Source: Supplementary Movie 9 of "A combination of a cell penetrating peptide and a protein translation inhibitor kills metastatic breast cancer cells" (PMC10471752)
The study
The authors work with NAF-1 44-67, a cell penetrating peptide derived from the human membrane-anchored protein NAF-1 (CISD2). They apply it to several human breast epithelial cell lines in culture, alone or together with cycloheximide (CHX), an inhibitor of protein synthesis, and follow the cells by live imaging.

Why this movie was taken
It is one of a set in which three cell lines (MCF-10A, MDA-MB-231 and MDA-MB-157) each receive peptide, CHX or both. Here MCF-10A, the control breast epithelial line, receives both: peptide at 15 µM and CHX at 100 µM. Single panel: phase contrast image in grey, with propidium iodide (PI) fluorescence overlaid in red. PI is in the medium and is the study's measure of cell death; it stains the nucleic acids of cells whose plasma membrane is no longer intact. Cells were imaged on a BioTek Lionheart FX at 37 °C and 5% CO2. The printed clock (h:min:s) runs from 0:00:00 to 19:56:29. Scale bar 100 µm.

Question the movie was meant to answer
How do MCF-10A cells look and behave over about 20 h with peptide and CHX together, and do cells become PI-positive, how many and when?

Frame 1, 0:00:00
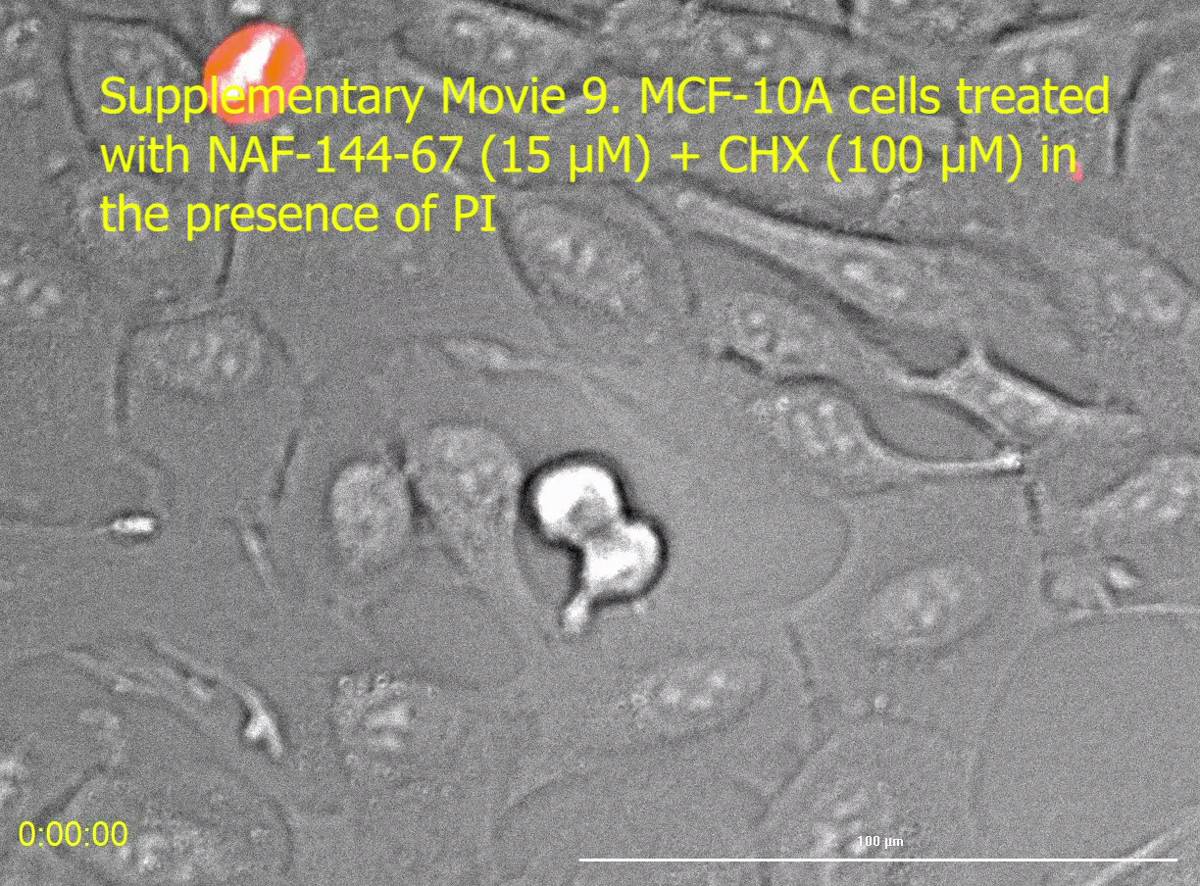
MCF-10A cells are non-tumorigenic breast epithelial cells that grow as a flat, adherent sheet, held to the dish by focal adhesions and to one another by junctions. Here the sheet is intact and the cells look healthy: they are thinly spread with broad lamellae, and their oval nuclei contain several distinct nucleoli, the sites of ribosome assembly. A few are spindle-shaped with narrow tails, as in migrating or loosely attached cells.

CHX blocks translation elongation, so the cells can no longer replace short-lived proteins, including survival factors such as MCL-1 and c-FLIP in other systems. The peptide comes from NAF-1, an iron-sulfur protein of ER and outer mitochondrial membranes. The combination asks whether these control cells tolerate the peptide without new protein synthesis, or whether any death needs it.

PI is excluded by nearly every cell, so their plasma membranes are intact. One rounded cell is strongly PI-positive and so was already dead at the first frame; a tiny PI speck is probably debris. A bright, two-lobed pair in the centre is rounded up but PI-negative. It is probably finishing cytokinesis, though an early dying, blebbing cell could look similar; respreading would favour division.

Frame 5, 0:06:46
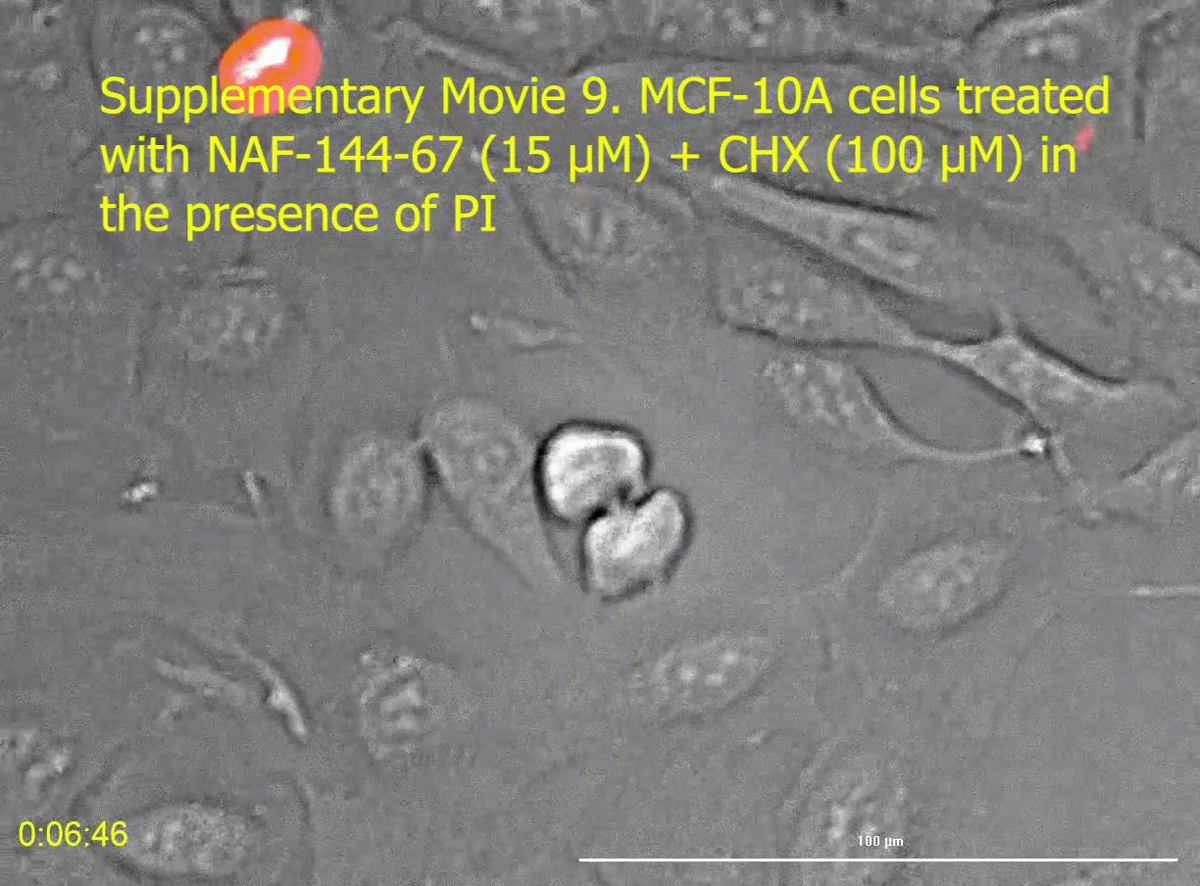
The central pair is most likely a cell completing division, as suspected earlier. Its two halves have become broader and more equal, and the waist between them has narrowed to a short bridge. The small protrusion on one half has been drawn back in. Dividing cells often form such blebs at their poles, where cortical pressure pushes out the membrane, and then retract them as actomyosin rebuilds beneath it. A dying cell would more likely keep blebbing and shrink. The halves also look less bright, as expected if they are starting to flatten, though a slight focus change may contribute.

In other cells, furrow ingression uses actin, myosin II and septins already made, and mitotic exit depends on destroying cyclin B, so CHX need not stop a division already under way.

The neighbours stay spread, with intact nuclei, and no new cell takes up PI, so there is no sign of rapid membrane permeabilisation by the peptide.

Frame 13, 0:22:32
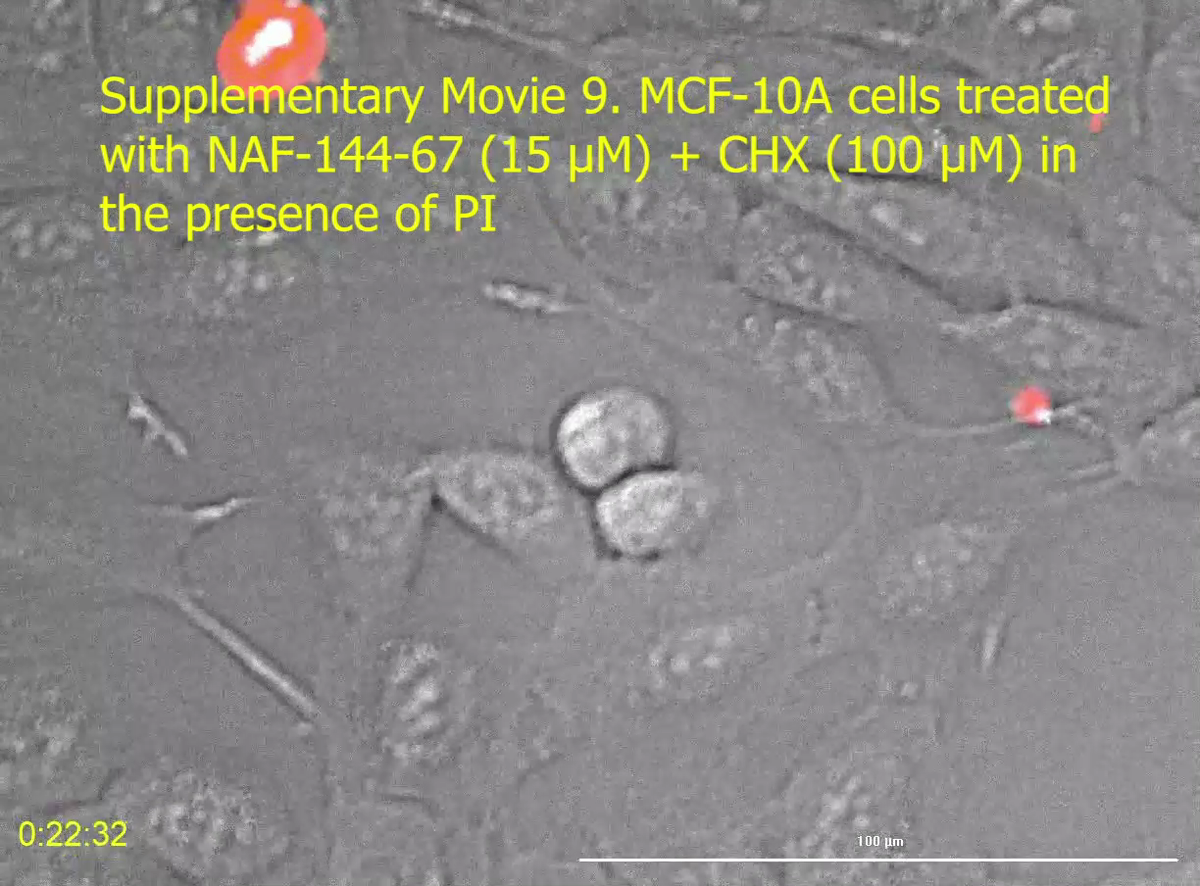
The division is moving into its post-mitotic phase: the two daughters now meet along a broad, nearly straight contact, and the lower one has begun to respread, its outer margin thinning into the dish. One daughter pushed out another large bleb on the way, so the retraction noted earlier did not end blebbing. That bleb is now gone and both cells have smooth outlines, suggesting that cortical tension has evened out after furrowing. Reattachment probably relies on existing integrins and actin, so this early step may not need new protein synthesis.

The surrounding cells remain spread and keep visible nucleoli. The nearby teardrop-shaped cell has become more oval and shifted its orientation, so the sheet is still motile.

A small refractile body at the tip of a thin cell process has turned PI-positive. It sat there without PI from 0:00 to 0:13, began to stain by 0:18 and is now about 6 µm across. It is much smaller than these nuclei and is probably a membrane-bound fragment of a dead cell that has just become leaky; it is not a newly dead cell. The daughters exclude PI.

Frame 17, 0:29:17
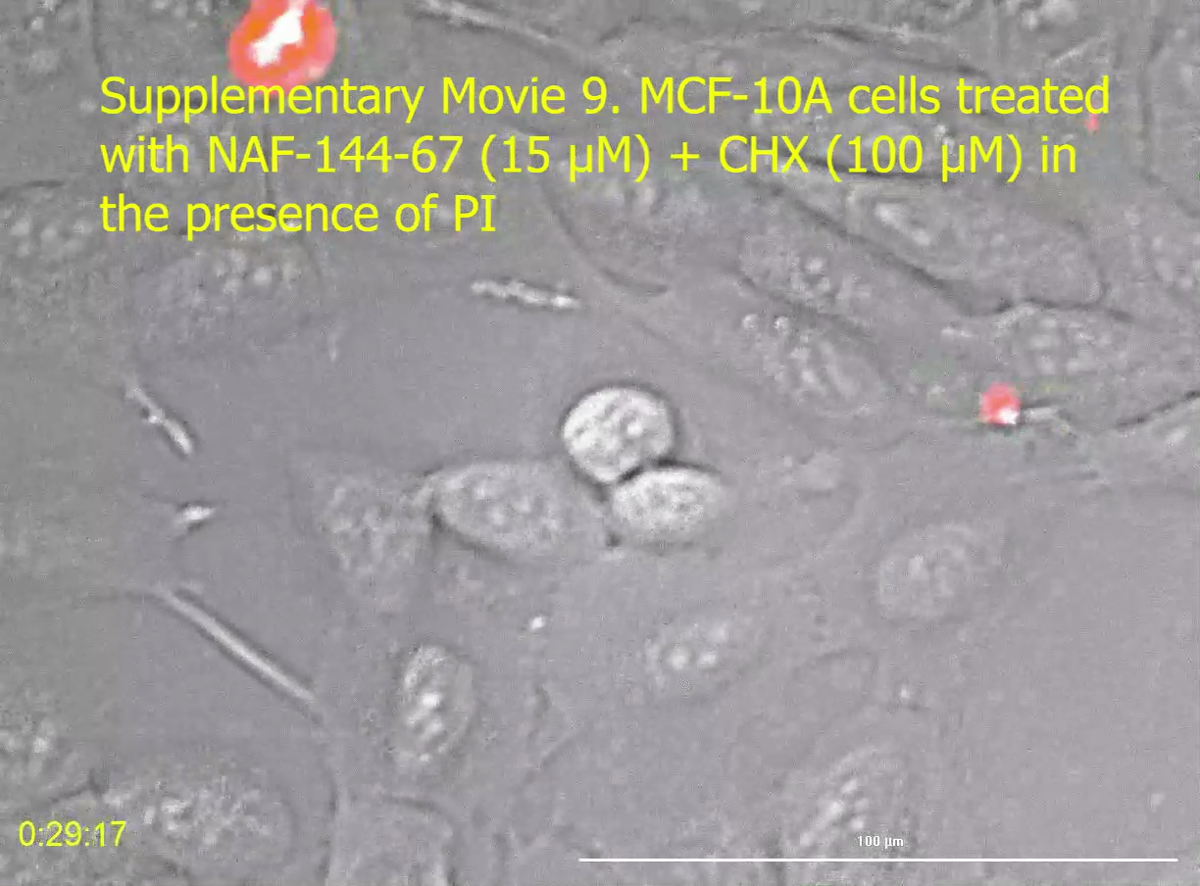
The daughters are respreading unevenly. The lower one has become a flatter oval and shifted slightly away from its sister, while the upper one stays round and bright, so it is probably less attached so far. Their contact looks shorter than the broad one described earlier, perhaps because the lower daughter's adhesions are pulling outward. Both stay smooth, without new blebs, which further favours division over death. Bright granules now show inside the upper daughter; they could be vesicles or re-forming nucleoli.

The teardrop-shaped neighbour has lengthened toward the pair and its dark lower margin has faded, as expected if it is flattening. A short bright rod in the sheet shrank and vanished within minutes. Such rods lack visible nuclei, so some of the "spindle-shaped cells" noted at the start are more likely ruffles or folded cell margins. Actin-driven edge movement therefore continues despite CHX.

The small PI-positive body has moved about 5 µm, but the nucleus of the flat cell below it shifts by a similar amount in the same direction. It is therefore probably carried with the cells around it, and need not be travelling along the process. No additional cell takes up PI.

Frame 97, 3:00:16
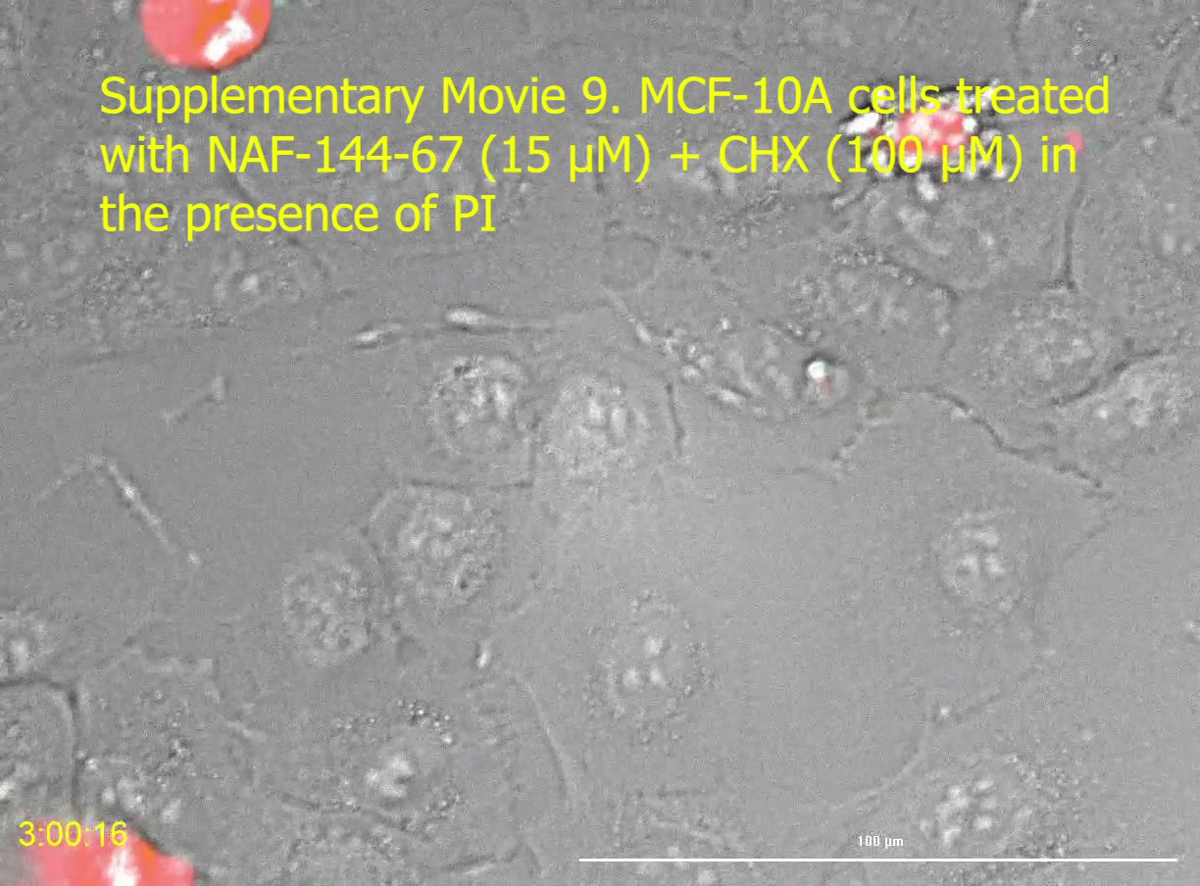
The sheet now splits into two fates: most cells stay attached and exclude PI, while two die. At the field's edge, one cell rounded up and blebbed by 0:36, began to take up PI by 1:07, and by 2:15 was swollen and PI-filled. A second, at the top of the sheet, started to bleb at about 2:10, showed its first faint PI at 2:38 in the middle of a cluster of bright blebs, and is now clearly PI-positive. In both, about half an hour separates blebbing from PI entry. That order suggests apoptosis followed by membrane rupture, though PI cannot identify the pathway or separate peptide from CHX.

The division is confirmed: by 0:51:50 both daughters had flattened, with nucleoli visible, and they now share a border as spread cells. Respreading therefore proceeded with CHX present.

The small PI-positive body dimmed and now sits in a rounded compartment beside a living cell's nucleus. That cell has probably engulfed it and may be degrading it. Fine perinuclear granules, perhaps lysosomes or lipid droplets, show in many survivors; untreated MCF-10A cells in the companion movie carry them too, so they are no sign of stress by themselves.

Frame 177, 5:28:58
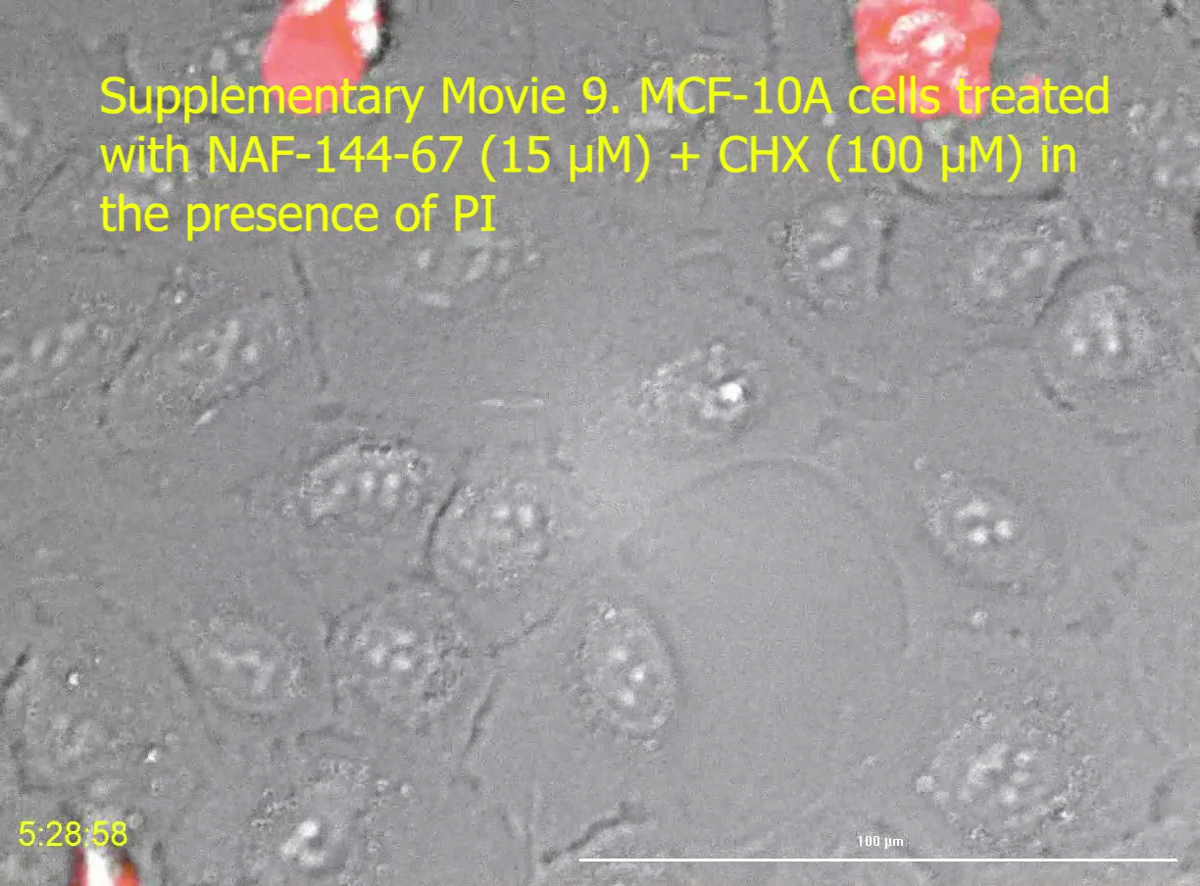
The sheet is surviving, and the interval mostly completes deaths that had already begun. The second dying cell stayed a knobbly cluster of blebs until about 4:37, with PI spreading through it, and by 5:06 was a smooth, swollen, PI-filled body. This fits secondary necrosis: the failed membrane lets in water, and the blebs swell and merge. No other cell in view becomes PI-positive, so peptide and CHX together have not produced a wave of death by 5.5 h.

The living cells still rearrange. A group beside the large central cell moved about 20 µm away while its nucleus stayed nearly in place, and its broad lamella now ends in a smooth arc. Pre-existing adhesion and actin proteins probably sustain this movement.

The body inside the living neighbour lost its PI signal by 3:22 but remains as a refractile inclusion beside the nucleus, consistent with digestion of engulfed nucleic acid. The perinuclear granules change visibly with focus, so their apparent number cannot be compared between times.

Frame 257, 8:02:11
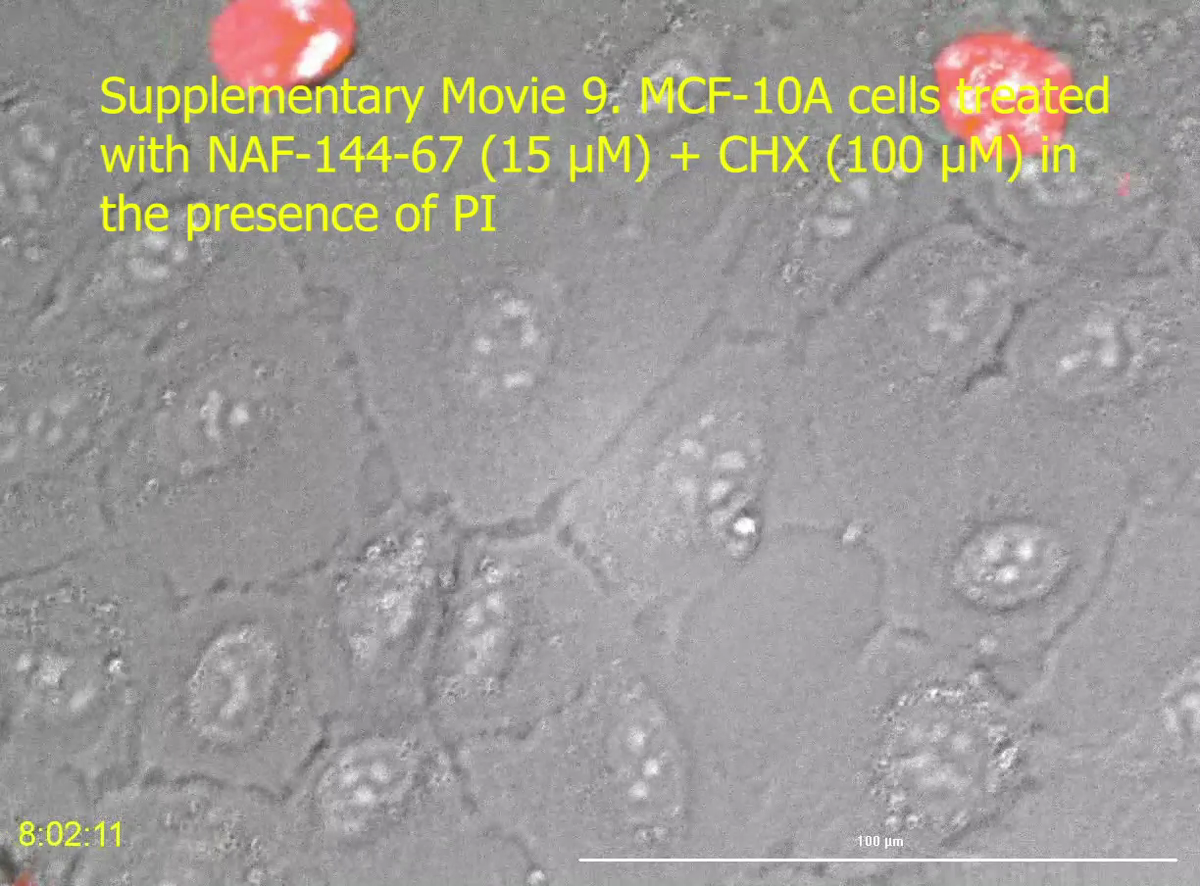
The surviving MCF-10A cells are rearranging into a more closely fitted sheet. Cells left of the broad lamella moved about 20 µm in 2.5 h and now pack side by side, and their margins meet in long seams with clear three-cell corners. The neighbours have closed in on the lamella, narrowing its arc-shaped front. Existing cadherins and actomyosin probably sustain this. In other epithelia E-cadherin turns over within hours, so lasting contacts would imply slow turnover or incomplete block by CHX. The seams also vary with focus and could be thickened margins or narrow clefts, so they do not prove stronger junctions.

No further whole cell becomes PI-positive. The tiny PI speck seen at the start is still here: it has stayed in this part of the sheet, often hidden by the caption, and from about 7:10 it emerges near a living nucleus beside the second dead cell. It moved about 20 µm in this interval and keeps its stain, so it is long-lived debris and marks no new death. The upper dead cells shift but stay swollen and PI-filled, so neighbours have not cleared them. The engulfed inclusion moves with its host's nucleus, supporting an internal location. Survivors retain distinct nucleoli.

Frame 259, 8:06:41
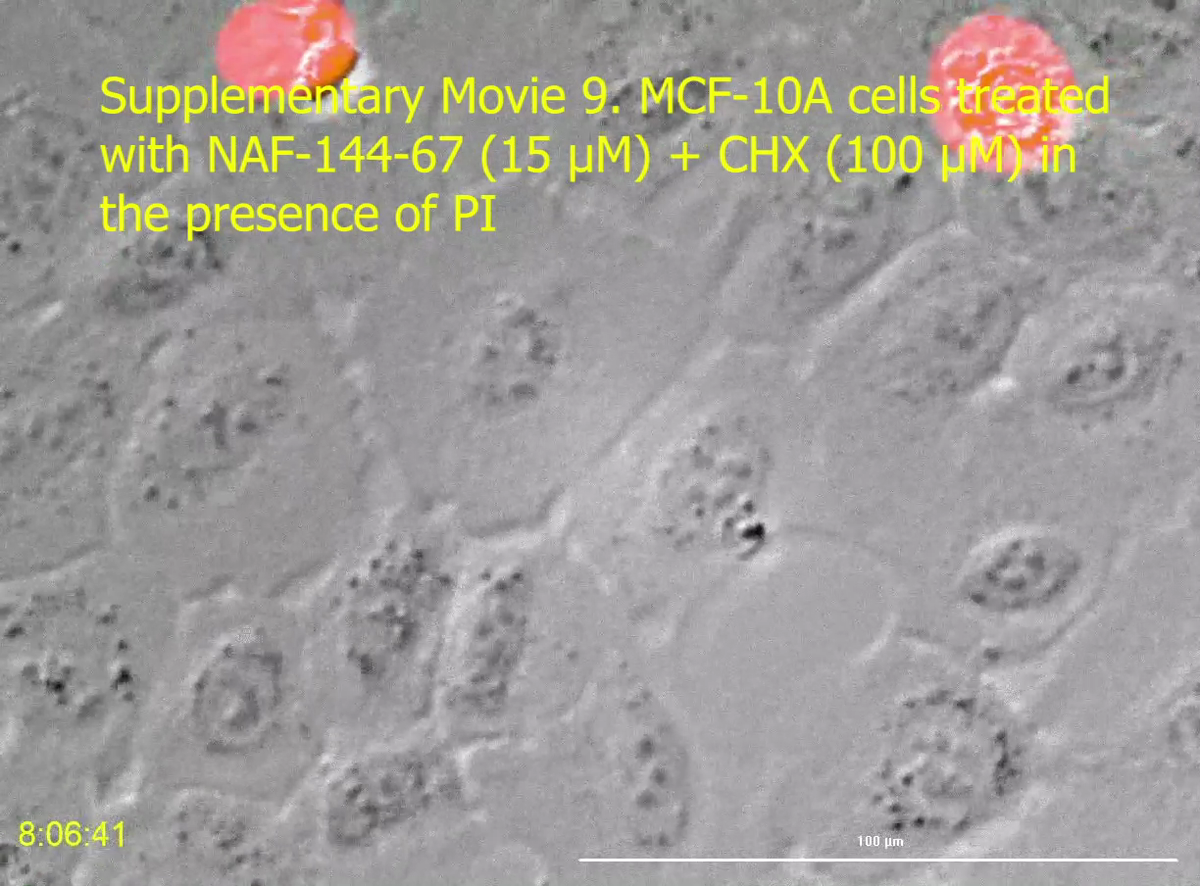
The sheet did not visibly change in these 4.5 minutes. Nucleoli, granules, cell margins and the engulfed inclusion all reverse contrast together, which marks a focus shift, not a sudden response in every cell. The nuclei, three-cell corners and arc-shaped lamella keep their places, so the cells remain attached and spread, and none newly takes up PI.

The two focal planes do help with earlier doubts. The perinuclear granules occupy similar positions in both, so they are real structures, probably lysosomes or lipid droplets, although their number still cannot be compared through time or read as stress. The cell borders also persist, now mostly pale where they were dark, so they are genuine margins, but neither plane tells sealed junctions from narrow clefts.

The two upper dead cells stay PI-filled. The small PI speck beside one is no longer visible. It also dimmed in a similar focal plane at about 7:10, so it has probably only left focus.

